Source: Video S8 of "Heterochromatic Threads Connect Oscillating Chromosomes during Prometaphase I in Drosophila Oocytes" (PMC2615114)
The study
The authors use live and fixed imaging of Drosophila melanogaster oocytes to study how homologous chromosomes that have not recombined (achiasmate) behave on the meiosis I spindle before metaphase arrest.

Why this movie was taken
It is one of a set of live recordings of FM7/X oocytes in mid-prometaphase I. FM7 is a balancer X chromosome that suppresses recombination with the normal X, so the two X chromosomes are achiasmate; the 4th chromosomes are always achiasmate, while the major autosomes are normally held together by chiasmata. An approximately stage 13 oocyte, dissected into halocarbon oil, was injected with OliGreen (DNA, green) and rhodamine-conjugated tubulin (spindle microtubules, red); overlap looks yellow to orange. Single panel. Each frame should be a maximum projection of a 10-slice confocal stack at 1 µm steps, about 40 s apart by the methods; the printed clock runs from 0.00 to 14.02 min. 23–24°C. No scale bar is given.

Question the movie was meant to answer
Where are the chromosomes on the spindle, and do their positions relative to each other, the spindle midzone and the poles change over time?

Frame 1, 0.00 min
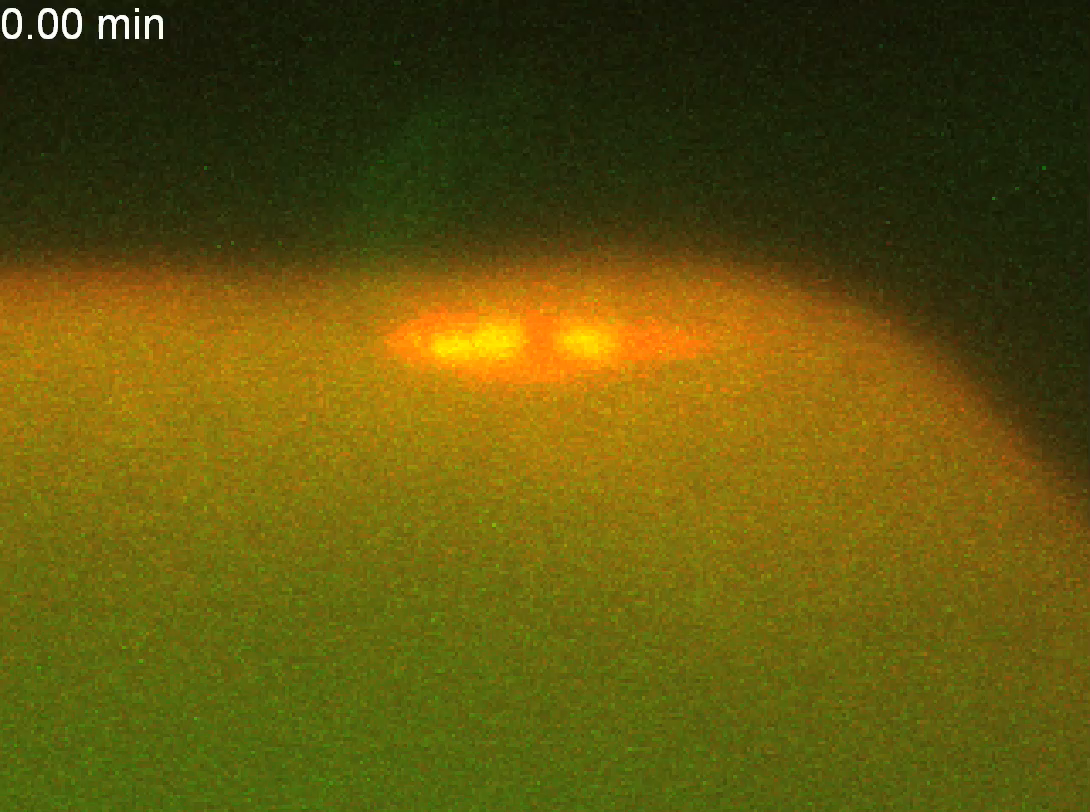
The oocyte is in prometaphase of meiosis I, with an assembled bipolar spindle lying parallel to the cortex and its chromosomes not yet gathered into one mass. Fly oocytes build this spindle without centrosomes: in other work, microtubules gather around the chromatin and motors such as the kinesin-14 Ncd bundle them into tapered poles. Rhodamine-tubulin shows that result here, a spindle just beneath the oocyte surface, narrowing toward both ends.

Chiasmata normally link the major autosomes, so opposite pulls on homologous centromeres balance and hold them near the midzone. The FM7 and normal X, like the 4ths, lack that link. Known work shows that heterochromatic pairing helps such homologues segregate, but how they position themselves before metaphase arrest is what the movie tests.

OliGreen now marks two DNA masses separated by a tubulin-rich, DNA-poor gap. The larger is two-lobed and reaches well toward the nearer pole; the smaller sits across the gap, with a longer stretch of chromosome-free spindle beyond it. OliGreen stains all DNA, so identity is inferred: the larger mass probably contains the autosomes, and the smaller could include an X that has moved out. One frame cannot say whether this separation is stable or transient.

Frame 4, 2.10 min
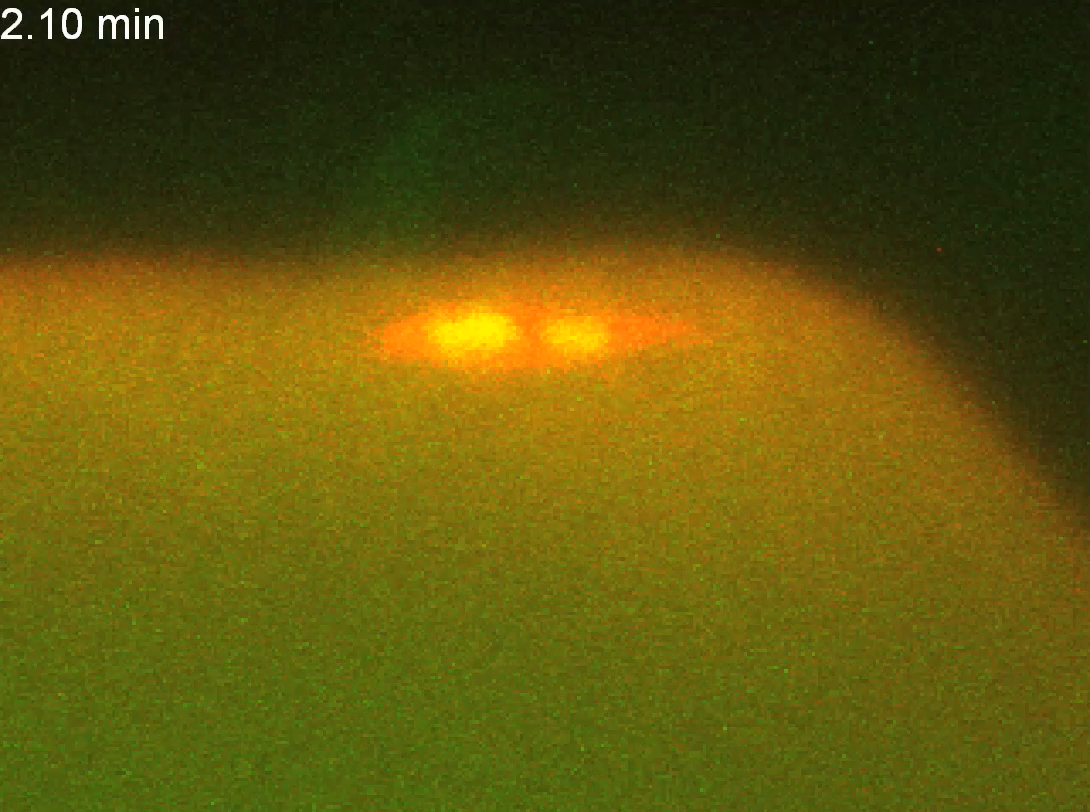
The chromosomes are shifting within a spindle that keeps its bipolar, tapered form, so their spacing at this stage is dynamic. The DNA-poor gap between the two OliGreen masses widened by 0.70 min, then narrowed over the next two time points and is now slightly tighter than at the start. The smaller mass kept its long chromosome-free stretch toward the far pole but did not advance into it. This looks like back-and-forth adjustment, not steady segregation.

The larger mass also rearranged: its two lobes drew together, were briefly notched at 1.40 min, and now form one compact body. Probably a chromosome on its poleward side moved in against its neighbours, although rotation in this projection could also hide a gap between lobes.

Such movement could reflect changing balance between poleward pulling at kinetochores and outward pushing on chromosome arms, meaning a push away from each pole toward the midzone; in other work, the kinesin-like protein Nod helps provide that push (PMC3154956). Neither force is visible here.

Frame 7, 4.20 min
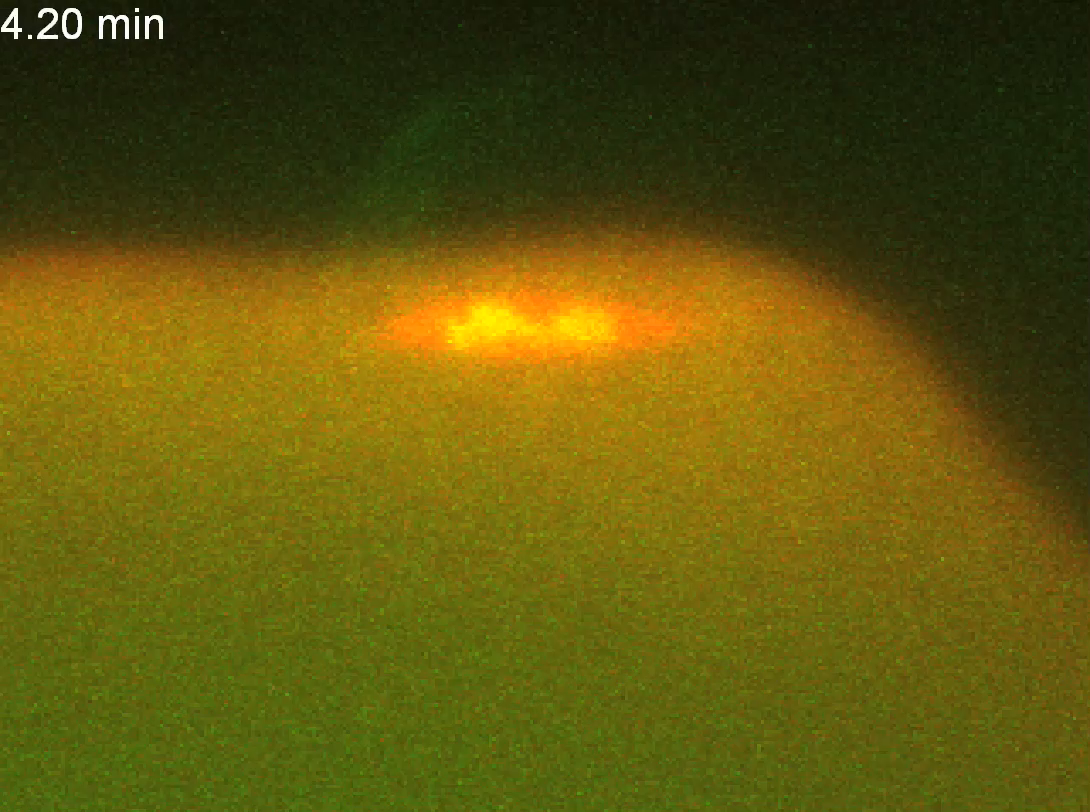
The chromosomes separate a little further and then DNA spans the gap between them, so they are still repositioning rather than committing to opposite poles. By 2.80 min the larger OliGreen mass had drawn in its outer lobe and compacted, and the DNA-poor gap had widened; it stayed open at 3.50 min. By 4.20 min, within one time point, the larger mass has opened out at both ends: a knob points toward its own pole, and a broad arm of DNA reaches across one side of the gap to the smaller mass, at about half that mass's signal. The smaller mass keeps its place in its half of the spindle.

The arm is too strong to be read simply as a thin link. Probably a chromosome, or one of its arms, is moving out of the larger mass toward the smaller one, although overlap in projection could contribute. In other work, heterochromatic threads join achiasmate X and 4th homologues as they move (PMC4207608), and such a link could let partners part and return, but threads are hard to recognise with a DNA dye alone (PMC3154956). None can be claimed here.

The spindle stays bipolar; any shortening so far is no larger than its variation between time points.

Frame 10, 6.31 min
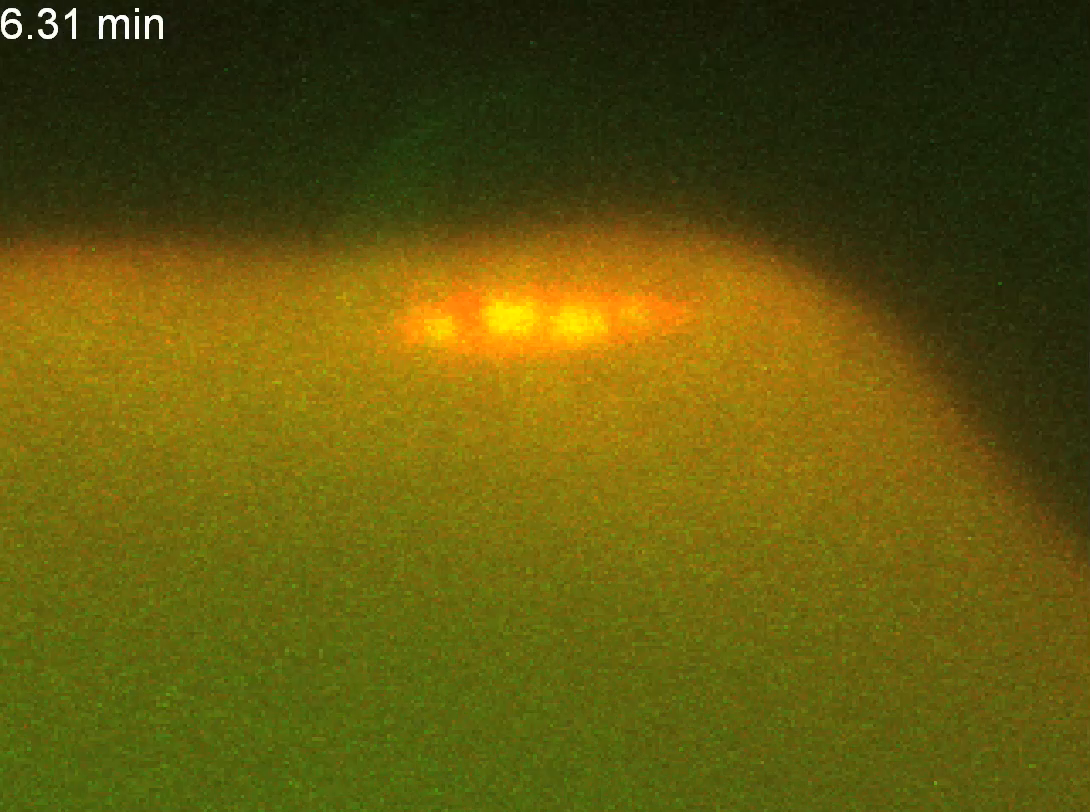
A large piece of chromatin has probably crossed the spindle midzone, and small bodies then separate from both main masses. The bridge is gone by 4.91 min, when the far mass is brighter and rounder. Its side held about a third of the OliGreen signal through 3.50 min, but holds about 44% at 4.91 min and 43–46% at 5.61 and 6.31 min. A lasting shift of about a tenth of the DNA fits a whole X changing half-spindles better than a tiny 4th. A change in depth could add to the far side's gain, which exceeds the near side's loss. Related work shows that achiasmate homologues can lie on the same side of the chromosome mass (PMC2631148), an arrangement that such a crossing could create or correct.

The knob near the closer pole is a separate body by 5.61 min, mainly because the central mass beside it moves nearly a tenth of the spindle length toward the midzone. A lobe lay about as close to this pole until 1.40 min, so this may be the same chromosome coming out again. On the other side, the mass stretches poleward by 5.61 min and leaves a fainter body apart by 6.31 min, giving four bodies in line, while the two central masses draw closer.

The outer bodies are probably achiasmate chromosomes. The bright one has about three times the signal of the faint one, so they may be an X and a 4th rather than homologous partners, unless depth dims the far body. This weakens my earlier guess that the larger mass held the autosomes: both central masses could contain autosomal bivalents. Poleward pulling probably moved the faint body out, while Nod-type pushing or balanced pulling may have moved the near central mass inward.

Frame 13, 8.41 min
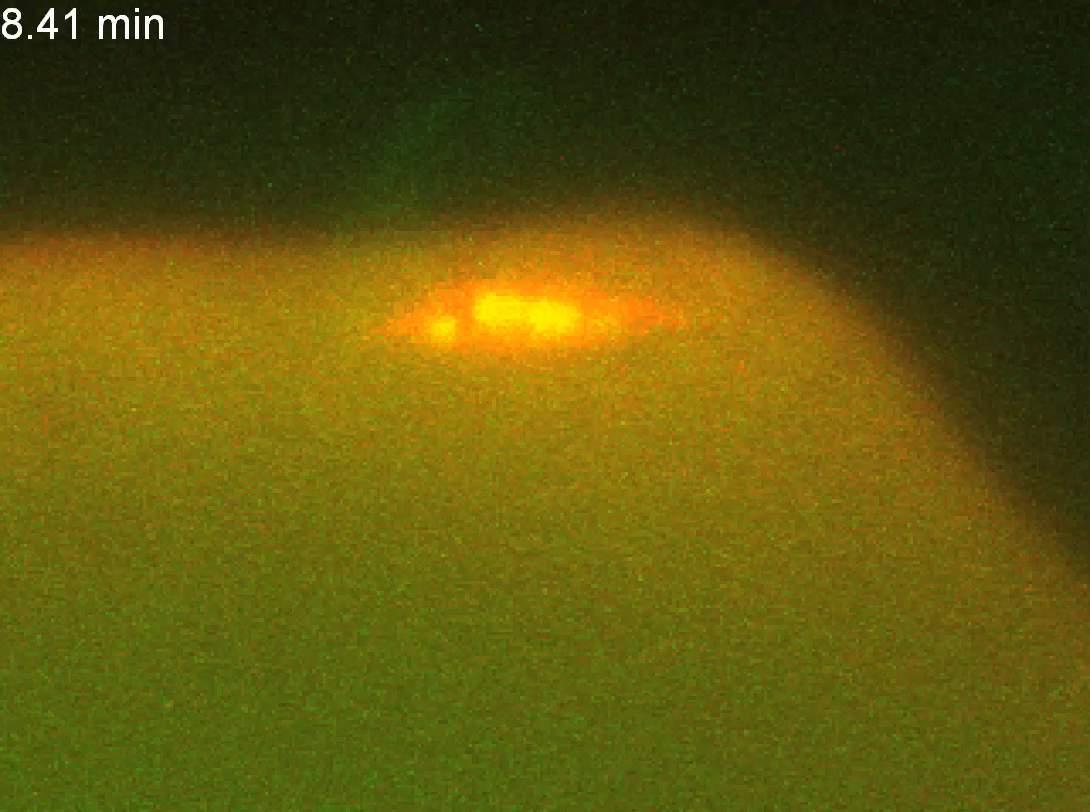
The two central chromosome masses draw together at the midzone while small outer chromosomes remain apart from them, so central gathering and outer position are at least partly uncoupled. The OliGreen-poor gap narrows through 7.71 min and is filled by 8.41 min, mostly because the mass on the far-pole side moves inward. If these are autosomal bivalents, balanced pulling through their chiasmata, plus outward pushing on their arms, could centre them. Their contact may be partly overlap in projection.

The bright small body holds its place near its pole, still separated by a narrow gap. Its faint counterpart drifts inward alongside the neighbouring mass and is barely distinct by 8.41 min, so the two sides again behave differently. Dimming could also mean a change in depth. These are probably achiasmate chromosomes, with no visible link between them.

Rhodamine-tubulin shows a spindle of nearly constant length, its near pole tapering more sharply, so gross spindle shortening does not explain the gathering.

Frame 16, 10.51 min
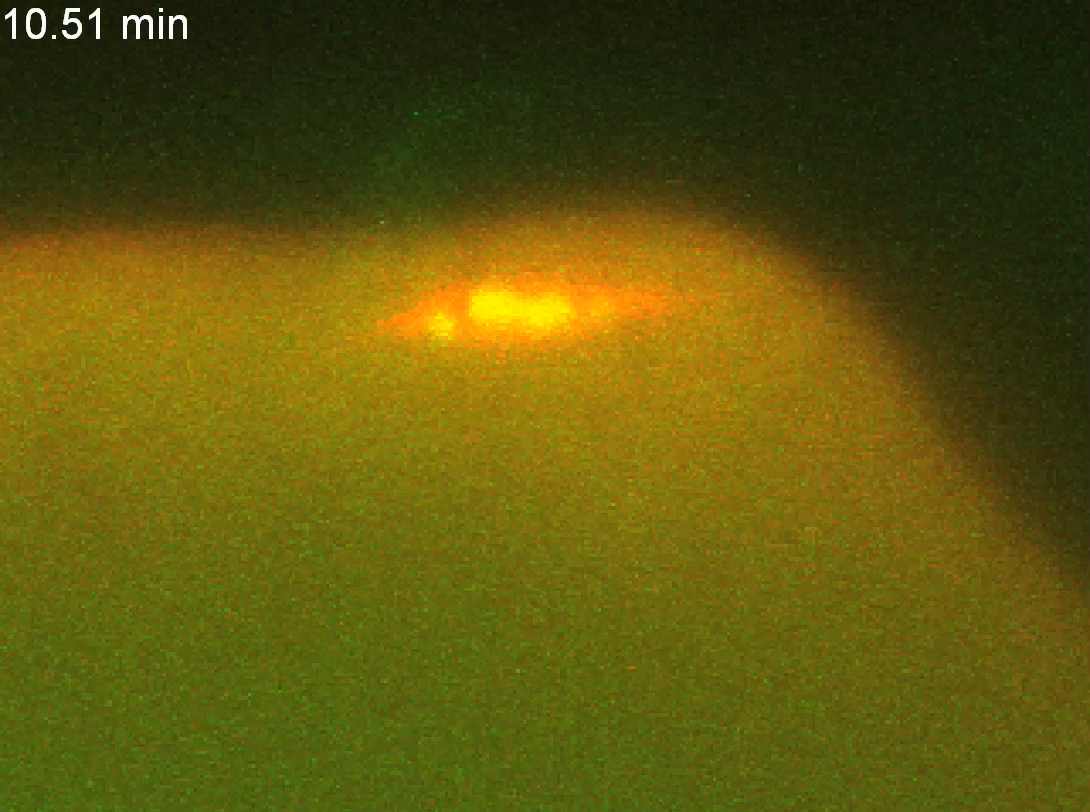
The central chromosomes stay gathered at the midzone while small bodies remain on both sides of them, so the oocyte now holds a more stable arrangement than the earlier opening and closing. The OliGreen mass stays continuous, is shortest and smoothest at 9.81 min, and shows its two lobes again by 10.51 min without splitting. Probably the autosomal bivalents are turning or adjusting against each other, held in balance by their chiasmata.

The bright outer body keeps nearly the same distance from the mass and its pole. Its faint counterpart is still there: it stands clear of the mass at 9.11 and especially 9.81 min, partly because the mass compacts away from it, then lies closer at 10.51 min. Its earlier fading was therefore not a full return into the mass. If these are achiasmate partners, poleward pulling and Nod-type outward pushing may be near balance on one side and less settled on the other.

The tubulin-marked spindle tilts slightly but stays bipolar, with no sign of anaphase elongation.

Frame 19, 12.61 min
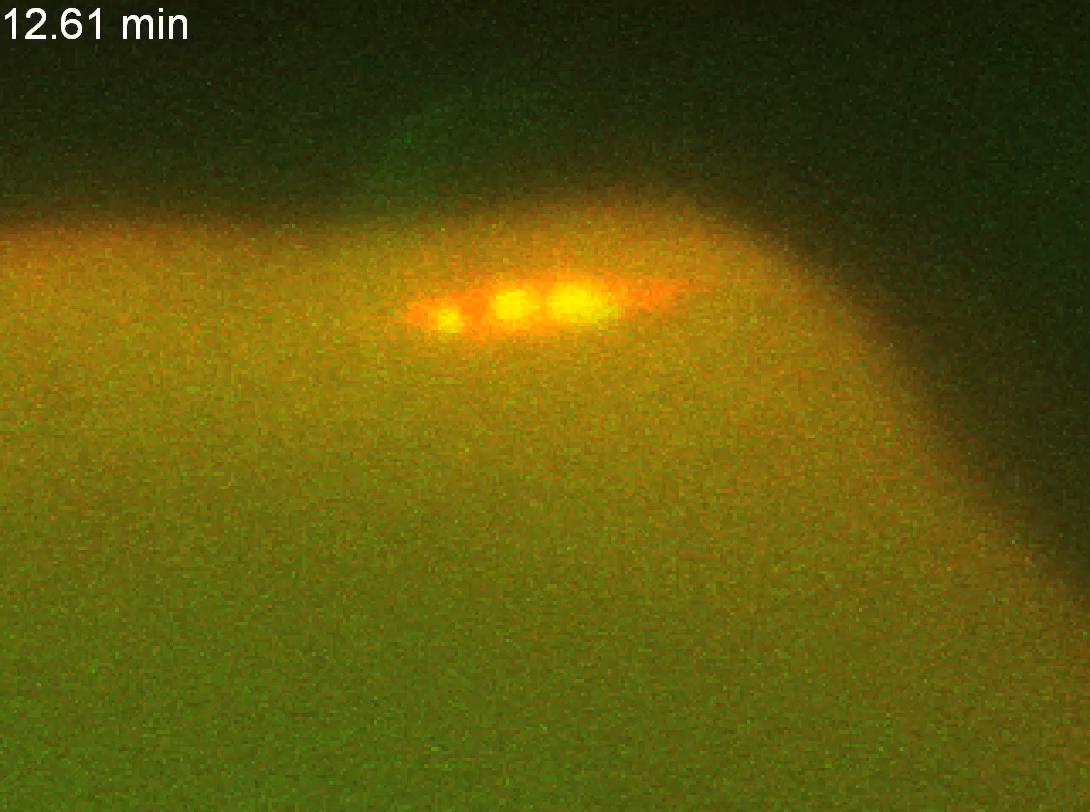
The two central chromosome masses part again, so their gathering was reversible and my "more stable arrangement" lasted only a few minutes. The OliGreen mass stays continuous and is compact at 11.91 min, then a narrow gap opens by 12.61 min, within one time point. Whole autosomal bivalents can shift relative to each other while chiasmata still join the homologues inside each, so this need not be anaphase; rotation could also expose an existing gap.

The small outer chromosomes again differ. The bright one stays near its pole, and its gap from the central chromatin widens mainly because the neighbouring mass moves away. The faint one is distinct at 11.21 and 11.91 min, but by 12.61 min the mass on its side is longer, with a tail toward that pole. That mass has probably met or overlapped it, perhaps as the small chromosome moved back under Nod-type outward pushing.

The tubulin-marked spindle keeps its bipolar form and nearly constant length, consistent with continued prometaphase movement.

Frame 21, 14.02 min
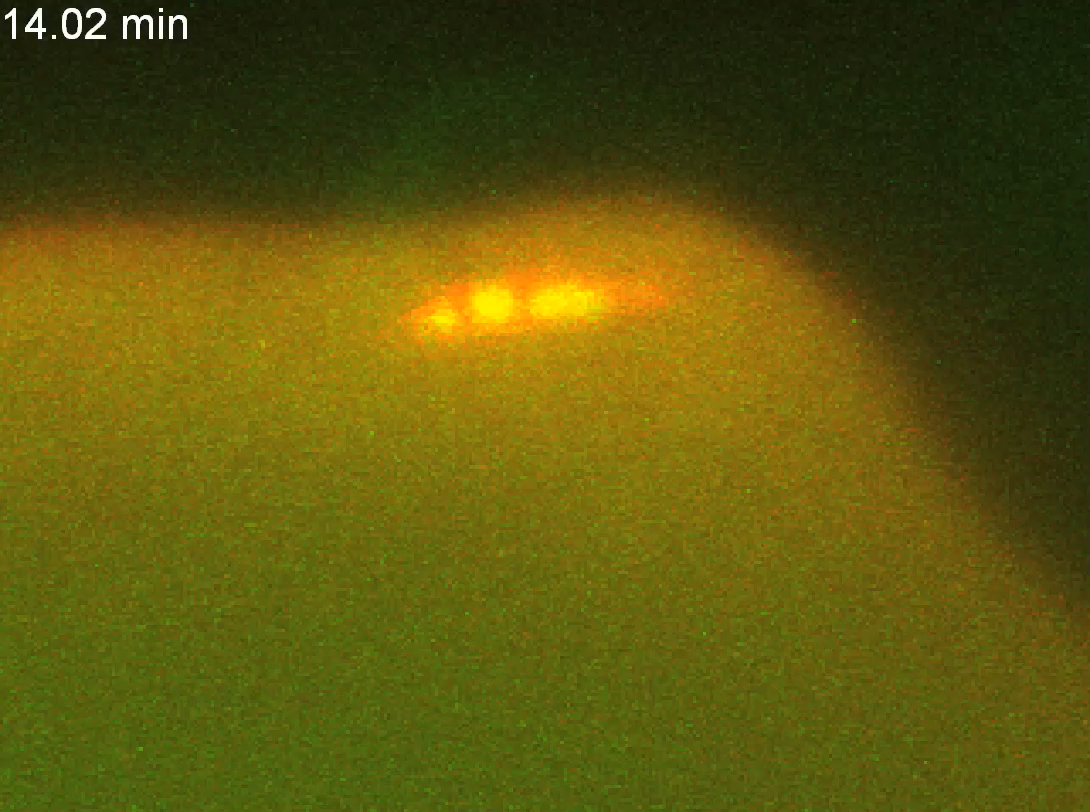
The oocyte ends the recording still in prometaphase, with its chromosomes changing neighbours on the spindle. The nearer central mass moves steadily toward the bright outer body, so the gap between them shrinks while the gap between the two central masses stays open and widens slightly. The outer body hardly advances and keeps its OliGreen signal, so this is mainly movement of the central chromatin, probably an autosomal bivalent shifted by unequal pulling.

The far central mass remains elongated, and the faint small body is no longer resolved, probably lying against it. The far side still holds about half of the DNA signal, so the parting of the central masses has not sent chromatin back across the midzone on any scale that shows.

The tubulin-marked spindle shortens by about a tenth over both time points, mostly at the far pole, through microtubule remodelling or tilt. Its length is therefore less constant than I suggested, but anaphase would lengthen it; in wild-type oocytes the spindle shortens as chromosomes congress (PMC3154956).

Overall, chromatin crosses the midzone once, small bodies separate on both sides and behave differently, and the central masses repeatedly part and rejoin; OliGreen cannot say which is X or 4th.

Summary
The oocyte holds its chromosomes on an acentrosomal bipolar spindle in prometaphase I. From other work, chiasmata balance the pulls on homologous autosomes, whereas achiasmate homologues lack that link, are joined by heterochromatic threads as they move (PMC4207608), and are influenced by poleward pulling and by Nod, which pushes chromosomes toward the midzone (PMC3154956). None of these forces or threads is visible here. At 0.00 min OliGreen marks two DNA masses across a gap, and this gap widens and narrows until 4.20 min, when a broad arm of DNA spans it. By 4.91 min the arm is gone and the far side's share of DNA signal has risen from about a third to about 44%, where it roughly stays before creeping up, so a chromosome-sized piece has probably crossed the midzone. A bright body is separate near the closer pole by 5.61 min, mainly as the central mass beside it moves inward, and a fainter one is apart on the far side by 6.31 min. Both are probably achiasmate chromosomes. The central masses meet at 8.41 min and stay joined through 11.91 min. They part by 12.61 min and remain apart at 14.02 min, as the nearer mass approaches the bright outer body. That body stays near its pole, while the faint one repeatedly merges visually with its neighbour. The spindle remains bipolar and ends shorter, so anaphase elongation does not explain the movements.

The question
The movie answers this partly. It shows clearly that positions change: the main masses sit on either side of the midzone at 0.00 min, meet there at 8.41 and 10.51 min, and are separate again at 14.02 min. Between 3.50 and 4.91 min about a tenth of the DNA signal shifts lastingly from one half-spindle to the other. That amount fits one X better than a 4th, and the DNA-only version of this recording is captioned as an X crossing the midzone. Which visible body is that X afterwards is not clear. Small bodies lie nearer the poles from about 5.61 min on one side and 6.31 min on the other. A lobe near the closer pole until 1.40 min joined the larger mass by 2.80 min, so the bright body may have gone in and come out again, but it barely moves after separating. A full oscillation of both achiasmate partners is not shown. OliGreen cannot distinguish X, 4th and autosomes, and projection hides depth.

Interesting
1. DNA bridges the two masses at 4.20 min and the far side keeps more DNA afterwards. This is best read as a chromosome in transit; a heterochromatic link could accompany it but would be too fine to claim here. Confidence in the shift is fairly good, and in the X identity moderate, because a change in depth could brighten the far side. Faster three-dimensional imaging with a labelled X would test it.

2. The outer bodies behave unequally: one holds its position while the other comes and goes, and the first has about three times the DNA signal. They may be different chromosomes, such as an X and a 4th, rather than partners, or kinetochore attachment may differ between half-spindles. The asymmetry is clear, but its cause is a guess, and depth could contribute. Tracking labelled X and 4th centromeres in three dimensions, in normal and reduced-Nod oocytes, would test it.

3. The spindle shortens by roughly a fifth between 0.00 and 14.02 min and tilts relative to the cortex. Microtubules may be remodelling as the oocyte approaches metaphase arrest; in wild-type oocytes the spindle shortens as chromosomes congress (PMC3154956), and pole-to-pole distance also rises and falls during prometaphase (PMC7202005). Apparent shortening is clear, but true shortening is uncertain because the spindle could tilt in depth. Measuring three-dimensional pole-to-pole length and photobleaching tubulin would separate these.

